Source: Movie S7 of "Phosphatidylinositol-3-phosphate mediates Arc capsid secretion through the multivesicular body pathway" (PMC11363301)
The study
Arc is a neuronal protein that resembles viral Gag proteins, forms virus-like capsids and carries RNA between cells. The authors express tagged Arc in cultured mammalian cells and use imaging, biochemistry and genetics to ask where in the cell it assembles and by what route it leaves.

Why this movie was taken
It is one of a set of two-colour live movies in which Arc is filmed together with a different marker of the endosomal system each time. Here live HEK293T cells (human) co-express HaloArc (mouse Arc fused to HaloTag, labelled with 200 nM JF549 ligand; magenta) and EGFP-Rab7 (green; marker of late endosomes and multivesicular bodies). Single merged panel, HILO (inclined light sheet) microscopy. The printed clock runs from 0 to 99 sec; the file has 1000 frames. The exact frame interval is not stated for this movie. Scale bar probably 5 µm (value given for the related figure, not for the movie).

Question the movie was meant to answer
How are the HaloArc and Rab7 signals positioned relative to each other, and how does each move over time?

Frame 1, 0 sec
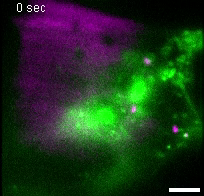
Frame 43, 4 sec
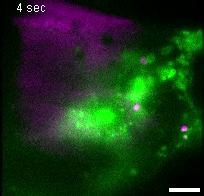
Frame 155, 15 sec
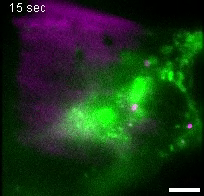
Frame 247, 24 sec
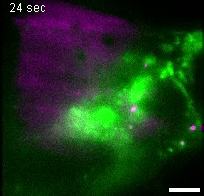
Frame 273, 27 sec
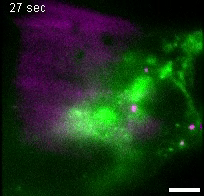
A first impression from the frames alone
The largest Arc–Rab7 overlap is a persistent diffuse cloud, not a punctum. Seen: a pale, roughly 4 µm cloud carries both signals beside the lower Rab7 mass throughout. It stays pale at 79–99 sec while diffuse Arc above it thins, and it looks richer in Arc than the neighbouring diffuse area. The equally or more Rab7-rich masses beside it show little Arc, so simple bleed-through of Rab7 signal into the Arc channel does not explain it. Inference: this could be an out-of-focus perinuclear pool of small Arc- and Rab7-bearing membranes, Arc being recruited near late endosomes, or only Arc cytosol of one cell stacked over Rab7 haze of another. The notes judged association mainly from puncta, so this could change the overall answer.

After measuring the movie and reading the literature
Pale Arc–Rab7 cloud is probably chance overlap
In one filmed field, a lasting pale cloud carries both diffuse Arc and Rab7 signal beside a dense Rab7 mass, but Arc does not rise with Rab7 across it and is nearly absent from the mass, so it most likely shows cytosolic Arc lying against blurred endosome signal rather than Arc held on endosomes.

The tests that would settle this (raw channels, z-sections, HaloTag-only with Rab7) cannot be run on a merged movie, and there is one cloud in one field. What follows is limited to it.

The authors judge Arc's route through late endosomes from bright puncta. The first reader pointed to a pale cloud beside the lower Rab7 mass. It is real. After correcting a colour-coding mismatch, cloud Arc exceeds its same-row neighbour and the area above in 20 of 20 windows (ratio to neighbour 1.43-1.96), but exceeds the upper Arc band in only 6 of 20. By integrated signal it is larger than the two puncta sampled (22,200, or 6,550 above neighbour, against 979-4,260).

Its meaning is weaker. Towards the mass, Arc rises to 85, then falls to 23 while displayed Rab7 stays near 190. Both masses are nearly free of Arc, which excludes bleed-through as the source, as the reader said. The pale colour is where a declining Arc field and a rising Rab7 haze cross. Diffuse Arc has vacuole-like holes of similar depth, so exclusion from packed organelles would be ordinary for a cytosolic protein; that the mass works this way is inferred, and hidden channel processing could also do it.

The reported persistence while Arc above thins is partly imaging: Arc drifts in row bands, and the cloud follows its Rab7-poor neighbour (r=0.92) more than the area above (0.50). Banding does not create the bump, since row contrast grows from 0.95 to 2.3 towards the mass. Thickness, focus or true enrichment remain.

One result went against my reading: fine Arc and Rab7 texture agree (r=0.57), and Arc is raised at 26 of 26 Rab7-spot detections. I therefore simulated smooth Arc without Rab7-linked structure through the same colour coding and similar compression. It also gave 26 of 26, mean rise 5.8-9.6 against 8.4 measured, and r=0.50-0.63. The strongest smoothing falls short of the measured slope, so a small true component is possible. I give association about 8-10%.

Broad diffuse overlap appears in 2 of 3 other HaloArc two-colour movies opened, so it is not peculiar to Rab7; no second Arc-Rab7 movie exists. Fig. 4C shows this cell with the cloud saturated to green, and only clusters are counted. The nearest opened papers treat diffuse versus endosomal HIV Gag and projection blur in widefield images. The cloud is unreported but is most likely projection; one or two cells is undecided. It does not change the punctum-based conclusion.

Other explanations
(1) Arc on, or recruited near, small Rab7 membranes, about 10%. For: local enrichment (20 of 20 windows), spot and texture agreement, the paper's PI3P binding. Against: Arc falls across the Rab7 plateau, 2 of 2 masses are Arc-poor, the cloud keeps pace with Rab7-poor cytosol, and the texture is reproduced without association. Not excluded.
(2) Hidden processing shaping the cloud edge, e.g. green subtracted from red, about 14%. For: the Arc hole follows the saturated mass. Against: 0 of 26 Rab7-spot detections show an Arc dip, though compression would mask small dips. Only cropping and merging are stated.
(3) Rab7 bleed-through as source, <1%: 2 of 2 masses read 7-15 against 85 in the cloud; Arc-poor Rab7 structures give slope 0.02-0.05.
One cell or two, undecided: Rab7-poor Arc territory, Arc-poor lower Rab7 cytosol (1.7) and the authors' outline favour two; the Arc hole matched to the mass, with Arc on several sides, favours one.

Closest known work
PMC11363301 (source, opened): same cell and markers, punctate Arc on Rab7 vesicles; no diffuse joint cloud. PMC10891346 (passages opened): HIV Gag-EGFP scored as diffuse, plasma-membrane or punctate, puncta partly CD63-positive; same contrast of pools for a Gag protein, but not Arc or Rab7. PMC11368818 (passages opened): projection and out-of-focus blur bias widefield fluorescence measurements; same optical problem, in microbes rather than endosomes. PMC9618187 (abstract in search only): lysosome colocalization pitfalls. Left as new: only a description of the cloud in this one movie; no biological result. 5 searches found no such cloud in print.

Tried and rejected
Uncorrected red/green correlations: the colour mismatch makes Arc and green anticorrelate (r=-0.91 where Rab7 is low), as predicted. Fine texture as evidence for association: rejected after simulations without association reproduced most or all of it; JPEG stood in for the real video codec, so this is approximate. Its shift scan peaked near zero at fine scale but off zero at coarse scale. Slow temporal Arc-Rab7 correlation in the cloud (r=-0.37) is not used: it is biased negative. Illumination banding as the full cause: rejected by row contrast. Other-movie overlap is one crude whole-cell correlation, assuming the same colour correction. S2 has no marker and cannot test the cloud; S1, S4 and S8 were not opened.

